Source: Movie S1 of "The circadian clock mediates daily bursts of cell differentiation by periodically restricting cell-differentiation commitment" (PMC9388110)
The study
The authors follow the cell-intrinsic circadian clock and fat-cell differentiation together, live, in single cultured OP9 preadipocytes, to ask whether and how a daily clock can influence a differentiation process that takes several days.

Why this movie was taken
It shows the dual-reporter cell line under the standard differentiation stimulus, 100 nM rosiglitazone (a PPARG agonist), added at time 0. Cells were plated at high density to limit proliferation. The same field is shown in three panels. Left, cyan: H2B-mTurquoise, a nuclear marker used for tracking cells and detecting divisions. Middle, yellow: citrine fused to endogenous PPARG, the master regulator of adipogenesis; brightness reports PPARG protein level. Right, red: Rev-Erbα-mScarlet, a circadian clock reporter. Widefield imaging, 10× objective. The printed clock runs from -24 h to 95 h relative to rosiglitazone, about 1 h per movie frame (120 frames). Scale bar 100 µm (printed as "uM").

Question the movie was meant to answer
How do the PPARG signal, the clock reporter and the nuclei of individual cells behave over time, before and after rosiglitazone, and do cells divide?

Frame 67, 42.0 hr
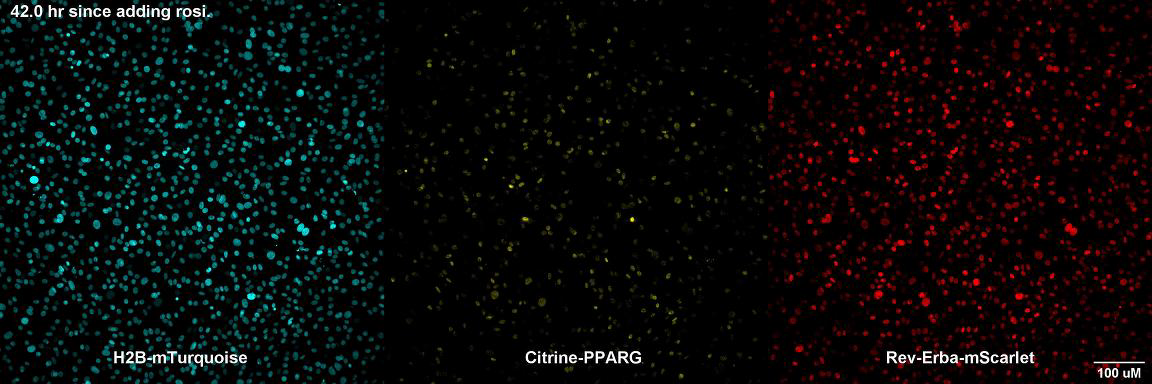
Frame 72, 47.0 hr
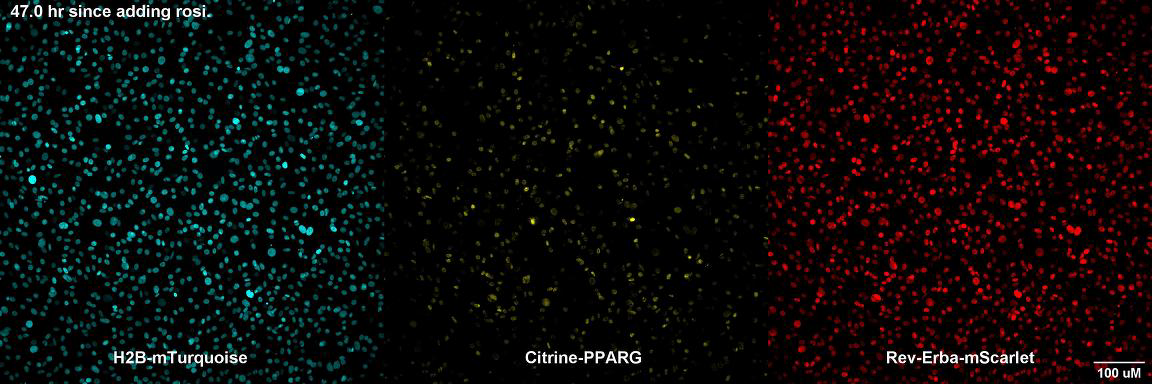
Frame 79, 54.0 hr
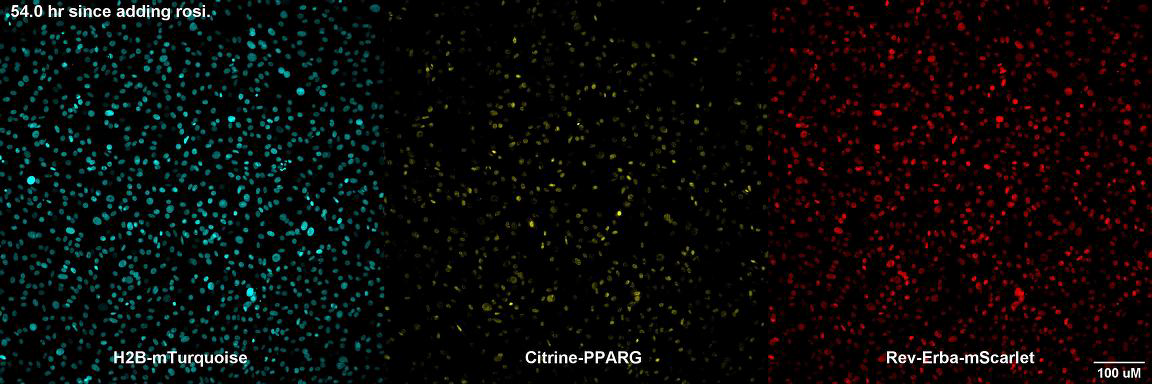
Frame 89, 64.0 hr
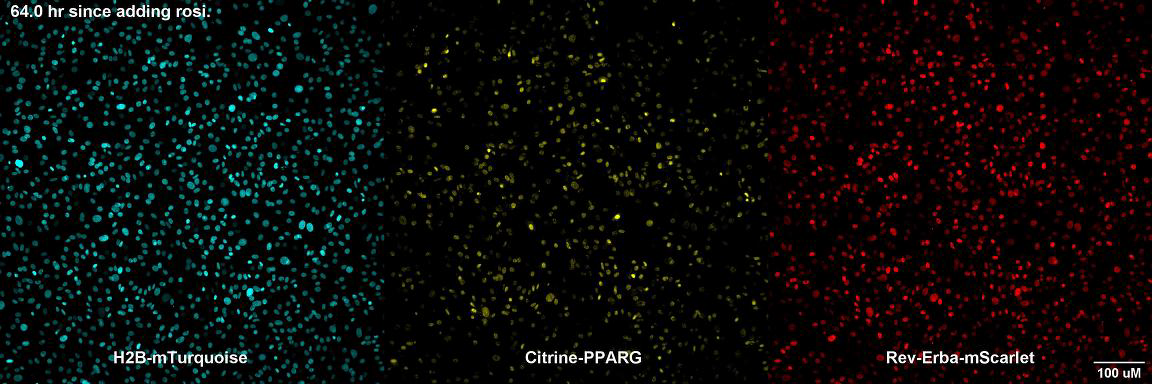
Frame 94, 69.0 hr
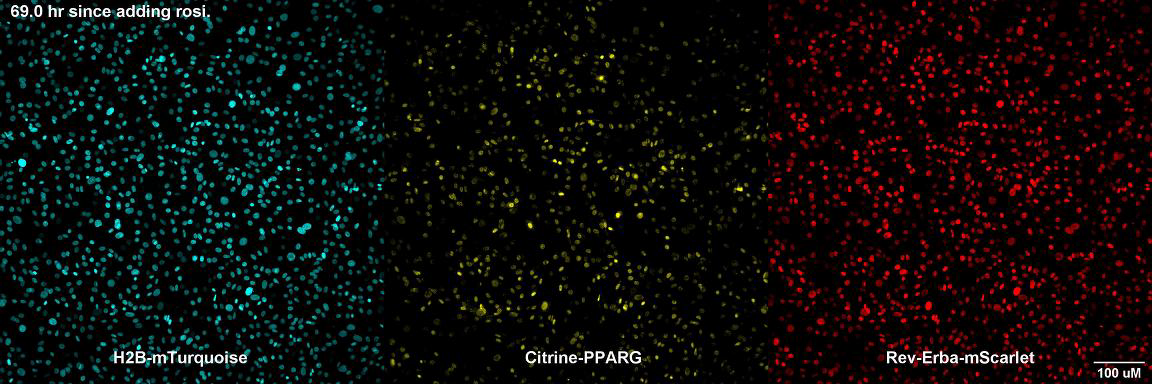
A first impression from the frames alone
PPARG behaves as a ratchet: production must be held up, not merely stored, when the clock falls. Seen in frames: PPARG flattens in the falling phase but does not drop, even though its gain has stopped for about 8 h. From other work in OP9 cells, PPARG protein is thought to turn over on an hour scale. If so, a flat level for 8 h means synthesis still matches decay, at a rate higher than in the previous cycle. This weakens the notes' suggestion that protein already made is simply kept. Inference: each upswing may step synthesis to a new level that PPARG–C/EBP feedback holds through the next downswing, a memory of earlier clock cycles. Continued rosiglitazone, or a citrine fusion that is more stable than native PPARG, could also hold the level.

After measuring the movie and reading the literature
PPARG gain slows, not stops, as clock falls
In one filmed field of fat-cell precursors, the average level of the fat-cell master protein PPARG does not drop when the daily clock reporter falls on day two but rises at under half its earlier rate, so cells are still making it; a step-by-step memory of earlier clock cycles is not shown.

Three tests that the ratchet needs cannot be run here: half-life of the citrine fusion by clock phase, nascent transcription, and withdrawal of rosiglitazone. A fourth came out against it. In the paper's Fig. 4A, cells without BMAL1 lose the waves yet still gain PPARG at a high, positive rate, so the climb does not need stored clock cycles. The ratchet is therefore not supported.

What is seen is narrower. While Rev-Erb falls from 49 to 57 h, mean nuclear PPARG in this one field goes from 13.8 to 16.05 display units. Its slope, 0.29 per hour, lies between 0.65 and 0.83 in the flanking upswings. So gain slows but does not stop. Nuclei already positive are close to flat, and they are a mixture: of 127 tracked, 27 fell, 58 held and 42 rose, against 19, 22 and 88 of 129 in the upswing before. In the 38 nuclei followed through both windows, only 20 slowed, which is not significant. The slowing is thus a population result. It also appears at 26-34 h, is not clear at 75-83 h, and at 0-8 h the signal actually fell, with a medium change as confound. H2B and nuclear area are steady, and the CEBPA movie lacks the plateau.

Does this need active production? The rise of the field mean does, whatever the half-life. Whether production exceeded the earlier upswing depends on turnover: it did only if half-life is below about 8 h. The authors' model implies 1.4 h if its rates are per minute, and another group reports about 2 h for PPARG. Held-up synthesis is thus likely, but inferred. My re-run of the model agrees for committed cells, yet it commits too few cells and its population mean dips slightly, unlike the movie.

The source paper already plots the pattern. Fig. 4A shows slope troughs that stay above zero and rise each day; Fig. S5 shows the same, but with negative slope on the first day. Locking of PPARG by feedback after commitment is known from the same lab. What remains is a wording point: the paper calls net slope 'synthesis rate', whereas for a short-lived protein the waves would mean synthesis rising faster and slower.

One loose end: intermediate nuclei do not fall on average in the falling phase, although the paper says uncommitted cells can drop back. Clipped display and unmapped threshold leave this open; the deposited raw traces, sorted by fate, could settle it.

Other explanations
(1) Passive persistence of a stable fusion (about 15%). For: 58 of 127 positives are steady at 50-58 h. Against: the field mean still rises, and published half-lives are hours. Mixed: 15 nuclei picked at 7-30 units before 0 h fell from 11.3 to 5.7 in 9 h, 16 picked at -9 h stayed near 12, but medium change, floor and selection confound this, and 4-5 brighter ones did not fall as a group (n=5, slope -0.23 [-1.22, 0.58]). (2) Averaging over rising, steady and falling cells (a contributor, about 60%, not exclusive). For: 42/58/27 of 127; the paired test is not significant (20 of 38). Against: all three level classes average at or above zero. (3) Slower degradation in the falling phase (about 10%); untested. The paper mentions Per2 acting on PPARG activity. (4) Rosiglitazone-driven steady climb plus a rhythmic term, no memory: fits the movie as well as the ratchet and is supported by the siBmal1 curve. It is compatible with the best explanation. (5) Display, focus or bleed-through artefact (<5%): H2B and area steady, S2 lacks the plateau, and the paper's raw-data slope curve shows the same slowing.

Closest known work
Nearest: PMC9388110 (source, opened): same reporter, same slope waves, feedback model with short-lived PPARG. What is left: only the remark that, with a short half-life, waves in net slope are not waves of synthesis falling; this is arithmetic, not a new measurement. PMC9721491 (opened): the same lab's citrine-PPARG under DMI; above-threshold cells keep raising PPARG after stimulus removal; cycloheximide chase finds no stabilisation by FABP4 (half-life value in a figure, not read); no clock phase. PMC8198760 (opened, passages): high PPARG is self-sustaining and keeps short-lived p21 made. PMC4959269 (opened, passages): consecutive feedbacks lock PPARG high; about half the cells stay high 24 h after rosiglitazone is withdrawn. PMC5137149 (opened, passages): PPARG half-life about 2 h, >4 h with NEDD4. A search for a circadian ratchet in adipogenesis gave only the source as relevant. The model's ref. 7 was not found or read.

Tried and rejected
A first tracker gave implausibly broad single-cell changes; the stricter linker was used. Binning by starting level made high bins appear to fall (up to 65% negative at >60 units, n=17) from regression to the mean and mislinks, so window-mean bins were used. The paired same-nucleus test came out non-significant (20 of 38). The decline after 0 h cannot serve as a half-life. My model re-run did not reach the paper's commitment fraction, and population means dipped slightly in falls (minimum slope -0.014 to -0.046), unlike the movie; it is qualitative only.

